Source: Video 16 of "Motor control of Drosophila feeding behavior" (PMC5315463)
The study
The authors describe the muscles and motoneurons of the adult Drosophila proboscis (the feeding organ) and use Gal4 driver lines to activate or silence small sets of neurons in living flies, to test what each contributes to proboscis movement.

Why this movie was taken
It combines artificial neuron activation with a natural taste stimulus. An adult fly, mounted on a glass coverslip, expresses the red-light-activated channel Chrimson under GMR58H01-Gal4, a line that includes several proboscis motoneurons. It was raised on food with all-trans retinal and filmed in a dark room. The fly is stimulated with sucrose (200 mM, applied to the anterior legs), first under control light (475 nm, picture looks blue), then under activating light (633 nm, picture looks red to magenta). The colours are illumination, not fluorescent markers. Single view in a black border. Recordings were made at 25 or 50 frames/s; playback speed, clock and scale are not given.

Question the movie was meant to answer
How does the fly's proboscis respond to sucrose under control light and under activating light, and does the response differ?

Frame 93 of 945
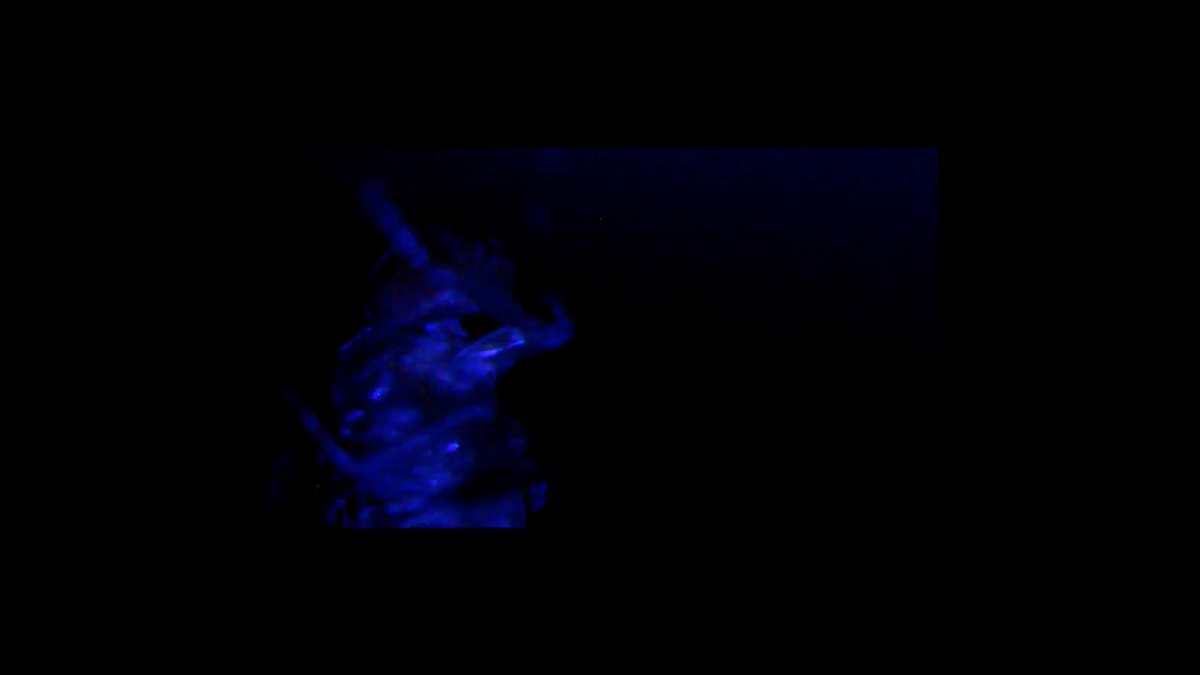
The system is a reflex that runs from taste to movement. Sugar-sensing neurons in the bristles of the foreleg tarsi detect sucrose and, as known from other work, signal through the nerve cord to the brain's feeding centre, the subesophageal zone. Motoneurons there drive small muscles that swing out the rostrum, unfold the haustellum, and extend and spread the labella; opposing muscles fold the proboscis back against the head.

In this fly, several of those motoneurons carry Chrimson, a cation channel that depolarizes them under 633 nm light once it has bound retinal from the food. The test is whether forcing them to fire alters the sugar-evoked sequence, for example by locking a joint or opposing a normal movement. The 475 nm light is the control, although Chrimson retains some sensitivity to blue, so it may not be perfectly silent.

For now the fly is under control light and appears to be at rest: no extended proboscis can be made out projecting from the head, and the appendages around the head and thorax look like bent legs. The proboscis is probably retracted, but the dim light hides its joints. Sucrose contact is not evident, so this is best read as a provisional baseline; a single frame cannot show movement.

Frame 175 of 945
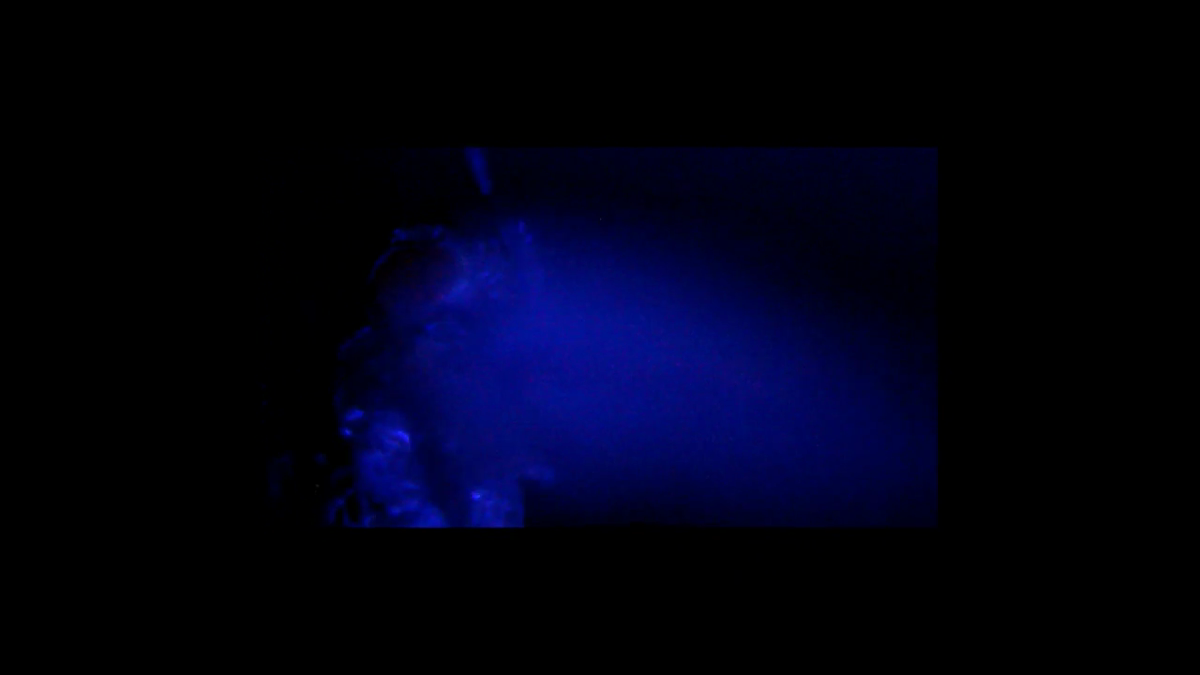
The fly is awake and its leg motor circuits are active, but no proboscis extension can be made out yet. The legs shift repeatedly: a foreleg held bent in front of the head changes posture, and other legs swing beside the body. The earlier "at rest" reading therefore fits the proboscis at most, not the whole animal. This is probably spontaneous struggling against the mount, since it begins before anything touches the forelegs. While the front of the head is in view, it stays rounded with no clear rostrum swinging out, so blue light alone is not visibly driving extension.

Late in the interval, a large, out-of-focus object arrives over the forelegs and in front of the head. It is probably the sucrose applicator, which would bring sugar to the tarsal taste bristles. Contact itself is not resolved, and the object's glare veils the mouthparts, so an early response could be hidden.

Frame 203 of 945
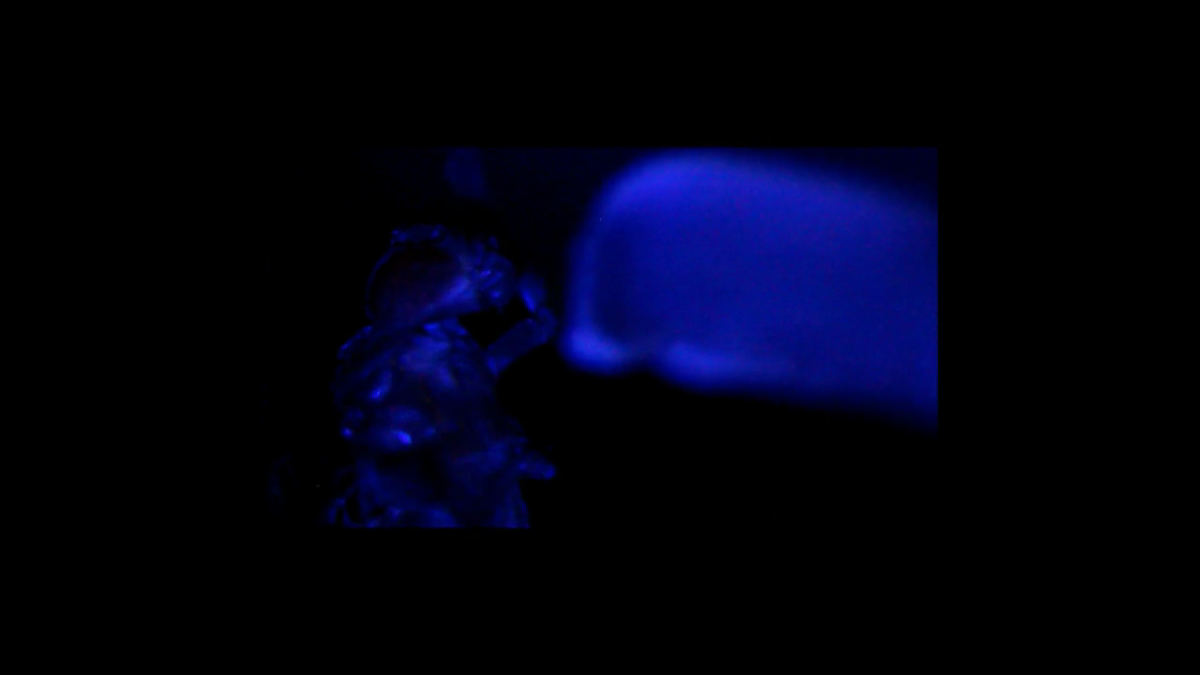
The fly keeps its proboscis folded, as far as can be seen, and the taste reflex probably has not been triggered yet. Sucrose is not volatile, so it must physically wet the tarsal bristles before the sugar-sensing neurons fire. Here the applicator draws back from the fly while coming into sharper focus, ending with a visible gap from the bent foreleg. When it covered the legs earlier, it was therefore probably at a different depth, still being positioned. A brief touch behind the glare cannot be excluded.

As the front of the head clears, no rostrum or haustellum can be seen swinging out; the jointed structure beside the mouthparts is most likely the folded foreleg. The applicator's nearness has thus evoked no visible extension, nor has blue light alone. Leg motoneurons remain active: a more posterior leg reaches outward beside the body and then is drawn back, consistent with continued struggling.

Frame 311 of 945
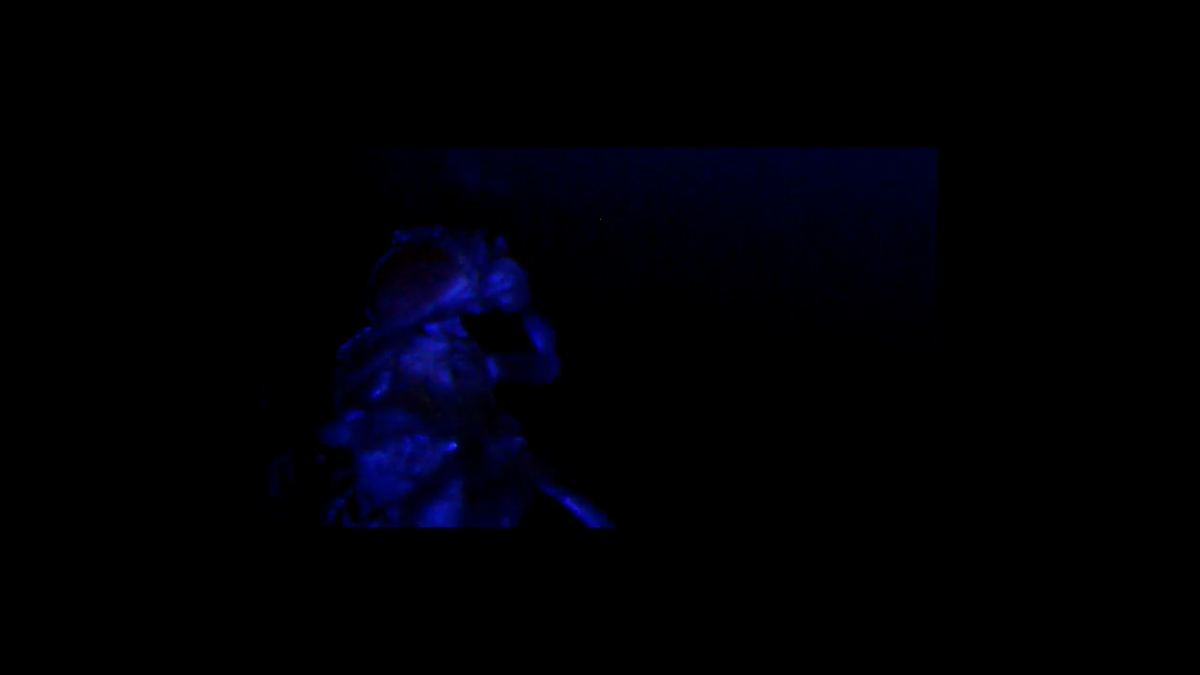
The fly now performs a full proboscis extension reflex under control light, so the pathway from foreleg sugar neurons to proboscis motoneurons is intact. A foreleg first straightens toward the applicator, and thin, dark leg segments overlap its edge until it pulls away. This is probably when sucrose wets the tarsal bristles, although overlap does not prove contact.

The mouthparts are still folded when the applicator leaves. Only about 6–8 frames later does the rostrum begin to swing out; the haustellum then unfolds, and within roughly another ten frames the labella are carried far forward as a rounded knob. Whether they spread cannot be resolved. The head pitches up with the extension. The proboscis stays out for some 40 frames while changing angle, then folds back against the head, leaving only a compact bulge at the mouthparts. Because the whole movement follows removal of the applicator, the delay probably reflects central processing and the build-up of muscle force, and residual sugar on the tarsi or persisting central drive must sustain it. With no food at the labella, retractor motoneurons probably then take over.

Because blue light was already on without visible extension, the sugar stimulus is the likely trigger. This is the comparison for the activating light.

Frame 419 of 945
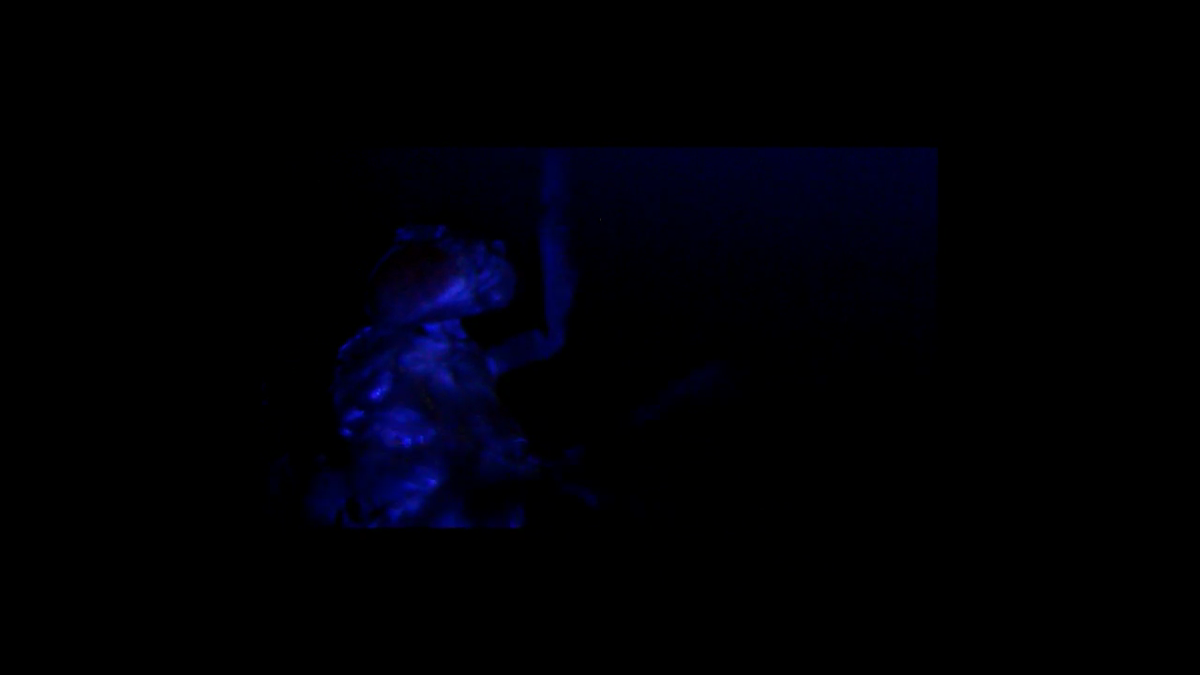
The fly finishes retracting its proboscis and keeps it folded while its legs stay vigorously active, so the proboscis and leg motor programs are running independently. The compact bulge left at the mouthparts draws in early, giving the front of the head a smoother outline. This is probably retractor muscles seating the rostrum as sugar-driven excitation fades. No further extension is visible, although the control light stays on, which strengthens the case that sucrose rather than blue light triggered the earlier reflex.

A foreleg folds down against the thorax, swings up in front of the head, drops from view and rises again, ending stretched past the face, while other legs sweep outward. These repeated reversals suggest struggling or searching for a foothold; sugar-induced arousal may contribute, but the legs were already moving before sucrose. A smooth, oval, bright body comes into view beyond the hind body for about ten frames, tilts, and is reached by a more posterior leg. It is perhaps an object the fly handles with its hinder legs; its identity is unresolved. No proboscis response follows it.

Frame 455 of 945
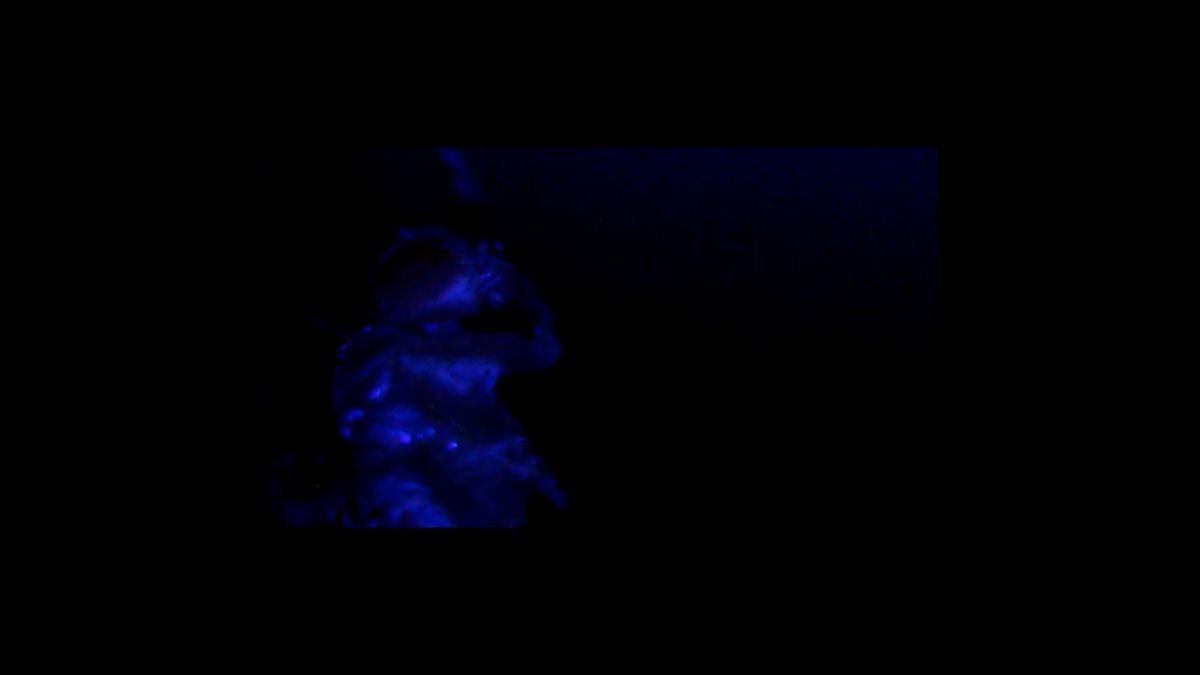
The proboscis motor system stays quiet under control light while the leg and neck motoneurons keep firing. The raised foreleg drops from in front of the face, rises again, then bends so that its outer segments come close to the mouthparts. Farther back, other legs extend and draw in. The head also turns or rolls briefly, broadening and brightening at its front, and is back in its earlier pose by the next view. Neck muscles probably cause this; because the whole head changes and no separate rostrum projects, it is unlikely to be a proboscis extension.

The foreleg's approach to the face could be a grooming stroke or continued struggling, as no repeated rubbing is visible. If sugar remains on its tarsus, it is no longer enough to evoke extension, perhaps because the taste neurons have adapted or central drive has decayed. A faint segment beyond the head is probably another leg, though its attachment is hidden.

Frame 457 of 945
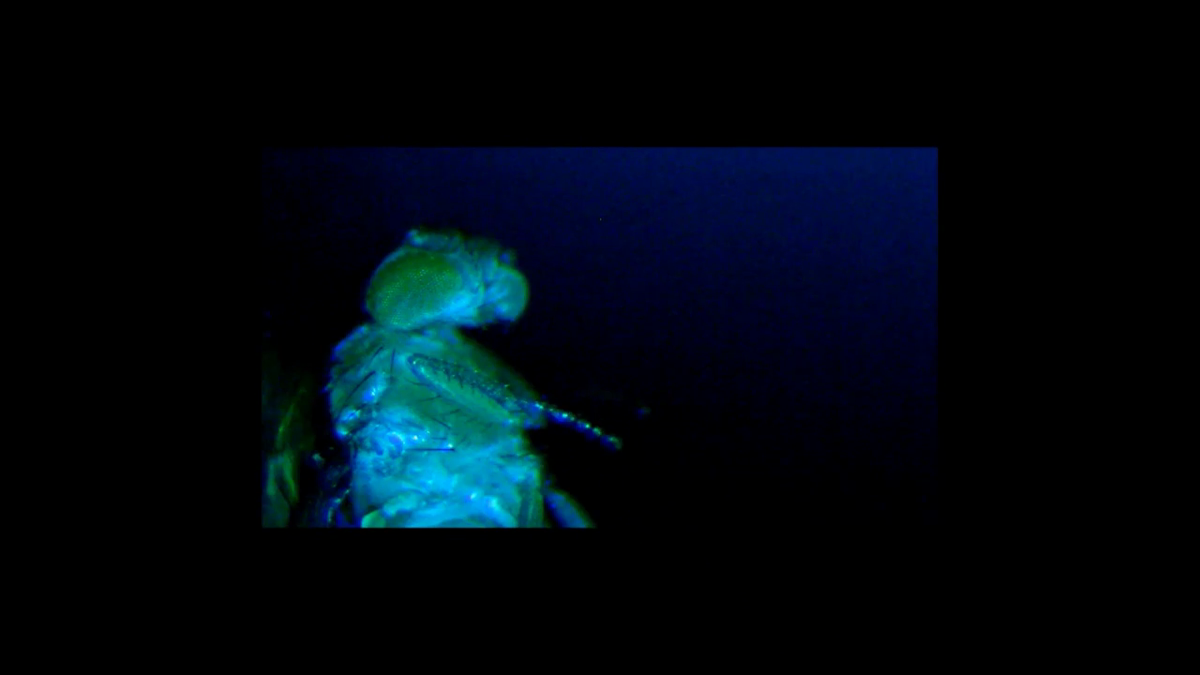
No proboscis movement can be inferred here, because the fly's whole posture and lighting change between consecutive frames. The foreleg goes from reaching past the face to folded against the thorax in a single frame step, while head and body also shift. This is almost certainly a cut to a new recording, perhaps of the same fly, so the apparent leg swing is not a motor act, and the gap hides whatever happened between.

The new recording gives a clearer starting posture. The foreleg is flexed at the femur–tibia joint, its knee lying along the thorax and its beaded tarsus, which carries taste bristles, projecting freely where an applicator could reach it. A rounded bulge below the antennae is probably the folded or slightly protruded proboscis; no long, unfolded haustellum projects. The illumination does not look like the 633 nm condition described, so Chrimson-driven firing cannot be assumed. No applicator is evident, making this another provisional pre-stimulus baseline.

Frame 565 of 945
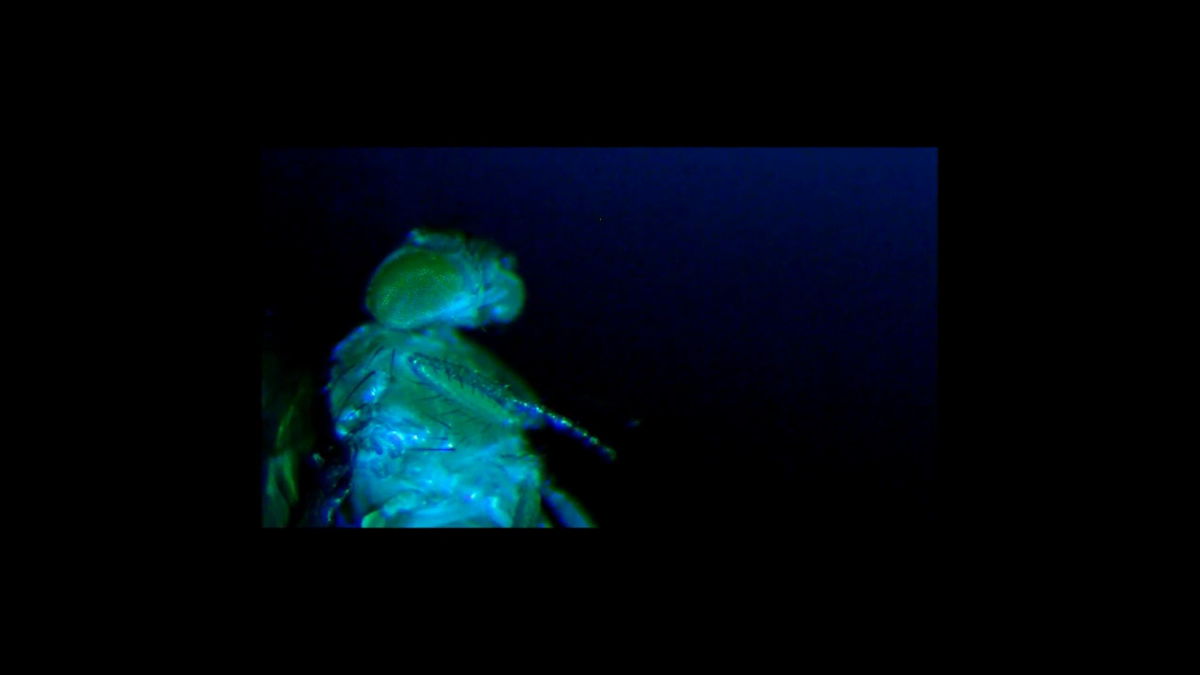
The fly's forelegs twitch rhythmically while the rest of the body stays almost still, a marked contrast to the vigorous struggling in the first recording. About seven times in this interval, every 12–18 frames, the projecting tarsus flicks up within a frame or two and then sinks back over the next ten or so, each time a little lower. The faint speck beyond it rises and sinks in step, so it is probably the tip of the other foreleg. The fast rise and slow fall fit a brief burst in leg motoneurons followed by passive relaxation. Both forelegs moving together points to a shared drive, probably central, although a pulse of hemolymph pressure could do the same.

The eye, thorax and rounded bulge below the antennae hold still through the twitches. No rostrum swing or haustellum unfolding occurs, and no applicator is in view, so the sugar pathway has probably not been engaged. The light still appears to be the control condition, and it again evokes no extension by itself. This steady baseline of the head should make any later proboscis movement easier to attribute to sucrose or to Chrimson activation.

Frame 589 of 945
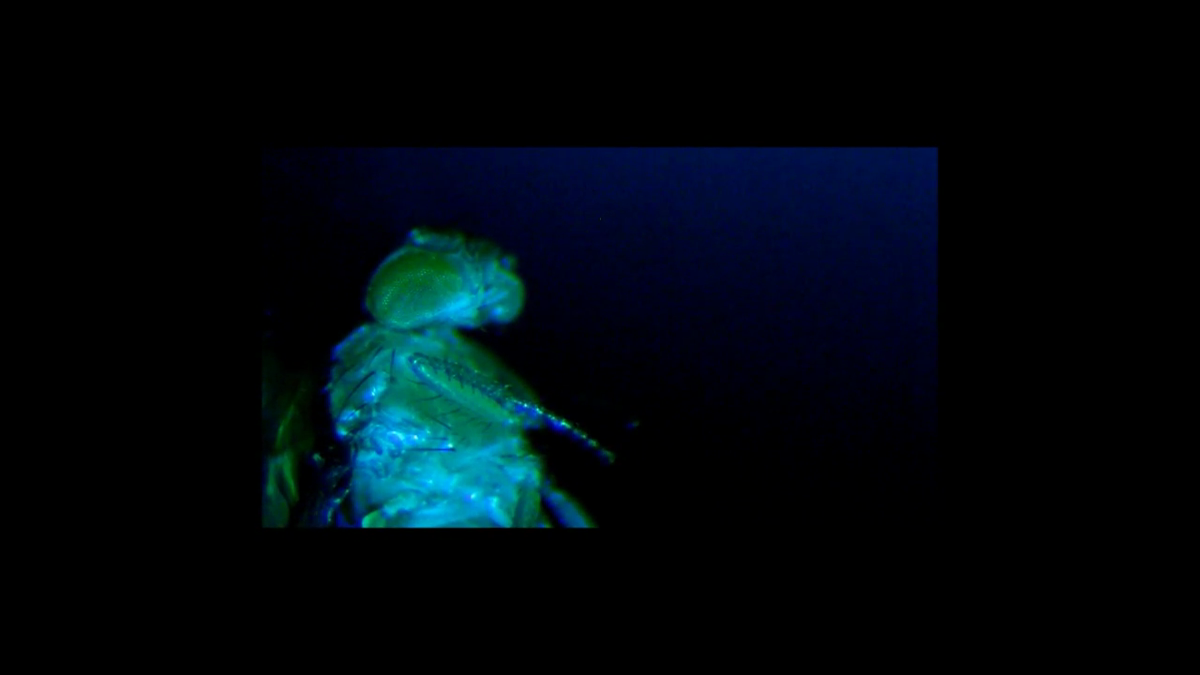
The fly keeps its proboscis folded while its forelegs go on twitching as before. The tarsus flicks upward twice more, the second time strongly, and the other foreleg's tip moves with it; after each flick both sink back to their low position. The femur and tibia hold their flexed angle, so the drive acts mainly on the outer segments. Between twitches, tonic motoneuron firing and the passive stiffness of the joints are probably enough to hold this posture. The mouthpart bulge does not move with the twitches, which suggests that they do not involve the proboscis motoneurons.

No applicator reaches the tarsus, so its sugar-sensing neurons have probably not been engaged. The light still looks like the control condition, and any residual opening of Chrimson by blue light remains too weak to move the rostrum or haustellum visibly. The interval therefore extends the proboscis baseline, but it does not yet test how activated motoneurons alter the response to sucrose.

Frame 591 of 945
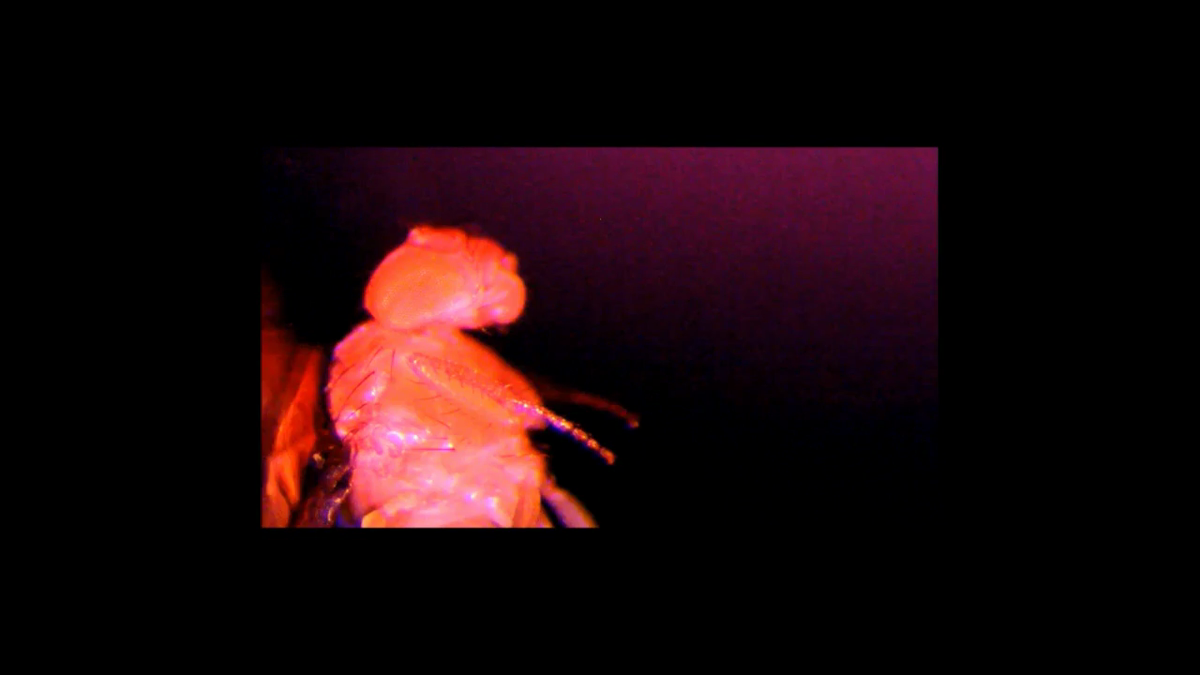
The fly enters the activating condition: 633 nm light comes on, so Chrimson should now be opening and depolarizing the GMR58H01 neurons, including several proboscis motoneurons. The fly has not visibly responded yet. Its mouthpart bulge stays compact below the antennae, with no swing of the rostrum or unfolding of the haustellum. Any slight forward change in the bulge's outline is too small to separate from the brighter lighting.

Only two frames have passed, perhaps 40–80 ms at the recording rates if playback is real time. Chrimson currents begin within milliseconds, but spikes must still build muscle force and move the joints, so this stillness does not show that activation is ineffective.

The head and flexed foreleg hold the same pose across the switch, giving a within-fly comparison. The stronger light also reveals a dim limb ending at the earlier speck, supporting its identification as the other foreleg's tip. No applicator is present, so any movement that follows before sucrose arrives would point to the light.

